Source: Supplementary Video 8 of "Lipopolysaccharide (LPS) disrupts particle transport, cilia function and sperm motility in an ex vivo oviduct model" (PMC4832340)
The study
The authors keep opened pieces of cow oviduct (the ampulla, from slaughtered animals in diestrus) alive in a dish, expose them to lipopolysaccharide (LPS, a component of the wall of gram-negative bacteria) or to buffer alone, and film cilia, particle transport and bound sperm.

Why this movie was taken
It is the LPS example of a pair on cilia beating; Video 7 is the buffer control. It shows ciliated cells of the ampulla epithelium, in HEPES buffer with 10 µg/ml LPS at 37 °C. Grayscale live video, 40x water-immersion objective, no fluorescent marker described; one panel. The methods give recording at 100 frames per second; this file has 150 frames and looks cropped, and its real frame interval and scale are not stated. Unsure: the supplement text calls this pair 5 and 6 in one place; the time in LPS is not given for this clip (samples were filmed before and after 2 h), nor whether sperm are in the dish.

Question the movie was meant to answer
How do the cilia of the epithelium beat in LPS, and does their beat frequency differ from the control?

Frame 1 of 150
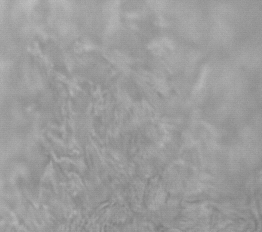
The tissue is the mucosal lining of the cow ampulla, where multiciliated cells sit among secretory cells and together move fluid, the egg and its cumulus along the tube. Each ciliated cell carries a tuft of motile cilia. In motile cilia generally, dynein arms spend ATP to slide the outer microtubule doublets past one another, and the axoneme turns that sliding into a bend: a stiff effective stroke, then a curled recovery stroke. Neighbouring cilia, coupled through the fluid, tend to beat slightly out of phase as a travelling wave.

LPS probes whether a bacterial signal alters this motor, in either direction. In other epithelia it acts through TLR4 and inflammatory mediators, but in airway cells it can also raise calcium within seconds through the channel TRPV4, without TLR4, and speed the beat (PMC5651912). Whether either route acts here is the open question.

At this moment the epithelium still bears cilia: fine, curved strands lie in clusters over the folded surface, some bent and some straighter, as expected if they were caught at different phases of the stroke. The rounded outlines in the lower part of the field are probably cell apices, ciliated or secretory. The strands look intact, with no obvious stripping of the surface, but a single frame cannot show whether they beat, or how fast.

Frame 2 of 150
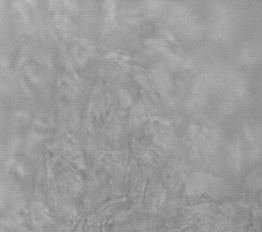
The cilia are beating: within one frame step the strands have taken new positions and curvatures across most of the epithelium, so their dynein motors still have ATP and still bend the axonemes in LPS. The kinked strand on the left flank of the fold has given way to differently angled ones, and the straight bundle beyond the fold is no longer recognisable, while streaks near the base line up in stronger parallel arcs. The strands have not all shifted together, as they would if the tissue slid.

Such a large rearrangement suggests that many cilia covered a sizeable part of a stroke. Local alignment alongside differently oriented tufts fits neighbours beating in related phases, but two frames cannot show a travelling wave. Nor can they give a frequency, since the true frame interval is unknown.

A rounded outline in the lower part of the field is still there, now flanked by upright streaks. It is therefore probably a cell apex with cilia sweeping over and beside it, since moving cilia alone would not be expected to hold the same outline.

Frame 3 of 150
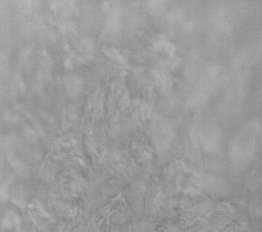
The cilia keep beating: a second frame step has again replaced most of the strand pattern, so the frame 2 change was not a one-off jolt or refocus. Near the base, the parallel arcs have given way to a peaked, looping bundle, while on the outer left flank short, scattered streaks are replaced by longer oblique strands lying side by side; lower on that flank the cilia form a crinkled tangle. The fold itself keeps its place, with a strand cluster still at its crest, so the axonemes are moving over a nearly stationary epithelium.

Few strands can be followed from one frame to the next, so the cilia probably cover a substantial part of their cycle per step. Mammalian oviduct cilia are generally reported to beat below about 25 Hz (PMC4538602), which at 100 frames per second would give at least four frames per beat. Either these cilia are near or above the top of that range, or the exported clip skips frames. Stroke direction, wave travel and any LPS effect on frequency remain unresolved.

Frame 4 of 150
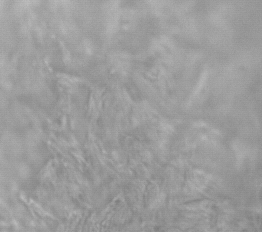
The cilia on the lower left flank have changed together: a crinkled tangle has become several nearly parallel, fairly straight oblique strands. Cilia of one tuft or of adjacent cells are therefore probably passing through similar phases, as expected when fluid coupling and shared basal-body orientation align their strokes. The straightening could be the stiff effective stroke, but a curved cilium seen edge-on would look the same.

Beyond the fold, a straight, blurred rod has appeared. It may be a ciliary bundle like the one lost after frame 1, now back at a similar phase, though a passing particle or sperm is possible; one return cannot give a beat period. The peaked outline near the base stays in place, so it may be a cell edge or slower cilia rather than a freely sweeping bundle. Beating clearly continues in LPS.

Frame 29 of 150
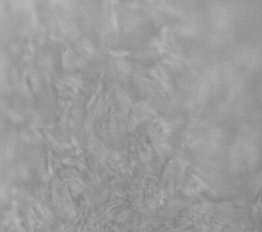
The cilia are still beating after many strokes, and the epithelium is in the same general state: tufts still cover the fold, which has hardly moved, with no visible stripping or stalled region. In LPS, the axonemes are therefore still bending and being supplied with ATP over this short clip.

The beat now looks rhythmic, and its pace differs between tufts. A kinked strand cluster on the lower left flank returns after three frames, with different arrangements between, whereas the cilia at the crest and on the opposite flank match their state four frames ago better than three. That suggests a beat of roughly three to four frames, though sampling this coarse could alias a faster one. At 100 frames per second it would mean about 25 to 33 Hz, at or above the usual oviduct range, so either these cilia are fast or the clip is subsampled.

The rod beyond the fold is absent now but was back at the same site two frames ago, favouring an anchored ciliary bundle over a passing sperm or particle. The peaked outline near the base has become shallow arcs, so it was more likely cilia than a fixed cell edge.

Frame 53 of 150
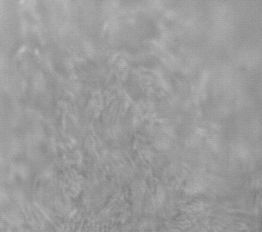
The ciliated cells hold a steady state: they are still beating across the fold after many more cycles, with no bare patch, stalled tuft or clear loss of stroke. In LPS, the dynein motors therefore show no visible failure over this short clip, though a modest change in frequency would not show without the control.

The rhythm persists on the left flank, where a mottled oval tuft and the oblique arc beside it return to nearly the same shape after three frames, with different shapes between. These axonemes are probably repeating a stereotyped stroke rather than flickering at random.

Not every tuft keeps that rhythm. The streak at the crest was present three frames ago but now gives way to a small loop, while a blurred rod beyond the fold is clear now and was absent then. My three-frame estimate is therefore better read as local: tufts may differ in frequency, or a period that is not a whole number of frames may drift against the sampling.

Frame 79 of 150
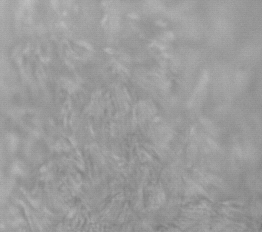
The ciliated epithelium is still in its steady beating state: the fold and its tufts keep their places, with no stalled or stripped area, so the LPS-exposed cells are still powering their axonemes with no visible decline within this clip.

The rod beyond the fold has returned after three frames, having faded in between, which strengthens the case for a bundle of anchored cilia passing through one phase of its stroke. It was also present at frame 53, and 26 frames is not a multiple of three but fits nine beats of about 2.9 frames, so this bundle probably cycles slightly faster than once in three frames. The crest and the opposite flank now resemble their state four frames ago better than three, which supports the idea that tufts keep different rhythms.

On the lower left flank, mottled cilia became long oblique strands and then returned only partly to the mottled form, with a straight strand still along one edge. The tuft probably repeats its stroke imperfectly, or its period drifts against the sampling. Absolute frequency and any LPS effect remain unresolved.

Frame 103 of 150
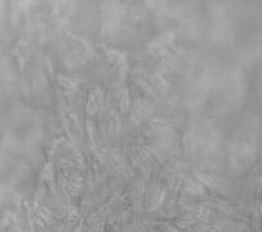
The ciliated cells remain in the same steady beating state: tufts still cover the fold, which keeps its place, and no area has stalled or lost its cilia. In LPS, their dynein motors show no visible fatigue so far in this clip.

The new evidence is about rhythm. The straight edge of the lower left tuft returns after three frames, although the short strands inside that tuft do not repeat exactly, while the crest and opposite flank again repeat after four. The rod beyond the fold is absent now but was present one frame ago, 23 frames after its last noted appearance. Together with the earlier sightings, that fits an anchored bundle with a regular apparent period of about 2.9 frames, so its stroke drifts against the sampling and it is caught at the same phase only in some stretches. Each tuft therefore probably holds its own pace. Aliasing still leaves the true period open, and nothing in this clip alone separates LPS from control.

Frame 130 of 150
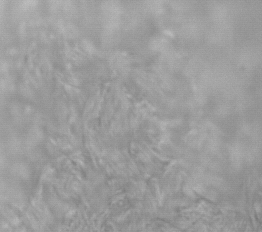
The ciliated cells are still in the same beating state: tufts cover the fold, which has barely moved, and none has stalled or been shed. In LPS, the axonemes are still cycling late in this clip, with no visible sign of a failing ATP supply or dynein motor.

The rhythm persists too. On the left flank, a blunt, rounded tuft end and the long arc along the inner edge return after three frames, having given way to looping strands and then a mottled patch in between. The opposite flank runs at a slower pace: a peaked strand near its base is present now but was not evident three frames ago, and the cilia there match their arrangement four frames ago better. Cells on the two sides probably keep different beat rates, as expected of tufts only loosely coupled through fluid, although the match is never exact and changing overlap adds to the difference.

The steady state argues against a rapid collapse of beating, but a modest LPS effect on frequency would need the control and the true frame interval.

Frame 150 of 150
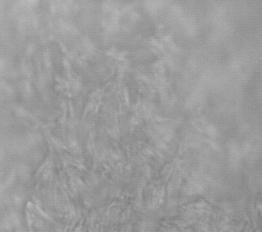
The ciliated cells end the clip as they began, with beating tufts over a nearly stationary fold and no visible stalling or shedding. Their dynein motors are therefore still bending the axonemes in LPS, and neither the pace nor the strength of the motion has run down over these 150 frames.

The upper left flank again repeats after three frames: a pair of upright strands, the bright tuft above them and the oblique strands alongside return close to their earlier places, after dissolving into arcs and then long slanting strands. Such joint recurrence suggests that neighbouring cilia keep similar phase relations from beat to beat. The crest streak has become a patch with an upright strand below it, and a long strand on the opposite flank has not returned. Both regions look more like their state four frames ago, so those tufts are probably beating at their own slower pace.

Across the epithelium the commonest apparent beat is about 3.3 frames, against about 5.8 in the buffer clip. If both clips have the same frame interval and neither is aliased, these LPS-exposed cilia beat about 1.7 times faster. One field per condition cannot show that LPS caused it.

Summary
Multiciliated cells of the cow ampulla move fluid and the egg by bending their cilia. In motile cilia generally, ATP-driven dynein slides the microtubule doublets, and the axoneme turns sliding into a repeating stroke. Here, in LPS, the strands changed shape and position at each early step (frames 1 to 4) while the fold beneath stayed still, so the cilia themselves were beating. The commonest apparent beat took about 3.3 frames, and local beats ranged from about 2.7 to 4.5 frames: near three on the lower left flank, near four at the crest and on the opposite flank. A rod beyond the fold came and went at one site about every 2.9 frames, so it is probably an anchored ciliary bundle. Pace and amount of motion were the same in the first, middle and last thirds, and no tuft visibly stalled or was shed. Times are frame numbers only, because the real interval is unknown: 150 frames last 1.5 s at 100 frames per second, but longer if frames were skipped.

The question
The movie answers this partly. It shows clearly that cilia keep beating in LPS, with no run-down. Beside the buffer clip (Video 7), they look faster: about 3.3 frames per beat against about 5.8, or 1.7 times the frequency if both clips share a frame interval. At 100 frames per second that is about 30 Hz against 17 Hz; at a hypothetical 30 it is about 9 and 5 Hz. Seventeen hertz lies within the range reported for mammalian oviduct (below about 25 Hz, PMC4538602), so 100 frames per second is plausible, but 30 Hz is high. If the clips were subsampled, aliasing could change or even reverse the difference. A later bovine study cites LPS as raising beat frequency in this kind of tissue, whereas severe natural salpingitis lowers it (PMC6659645). One field per condition, with unknown LPS exposure time, cannot establish the effect: that needs the true interval, many fields and replicate animals. The paired sperm clips (Videos 1 and 2), where motion may mix cilia and sperm tails, differ little (about 4.7 and 4.5 frames).

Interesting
Tufts keep their own beat rates. The pattern of faster and slower places in the first half of the clip recurs in the second, both in LPS and in buffer. Cells could differ in intrinsic frequency, for example in resting calcium, with fluid coupling too weak to lock them together. Confidence is high for stable differences in apparent rate, low for the cause; calcium imaging combined with beat maps would test it.

Neighbouring cilia keep a phase relation over short distances. It fades within roughly one to two cell widths, in both clips, which fits coordination within a tuft and perhaps with the adjacent cell. Confidence is moderate for local coordination and low for a travelling wave; phase maps, repeated in more viscous medium, would test coupling.

If the faster beat is real, LPS may stimulate these cells rather than paralyse them. In airway cells LPS opens TRPV4, raises calcium and speeds cilia within seconds (PMC5651912); a similar clearance response here is a guess. Nothing in this movie reports calcium or TRPV4. Confidence is low; filming the same field before and after LPS, with and without a TRPV4 blocker, would test it.

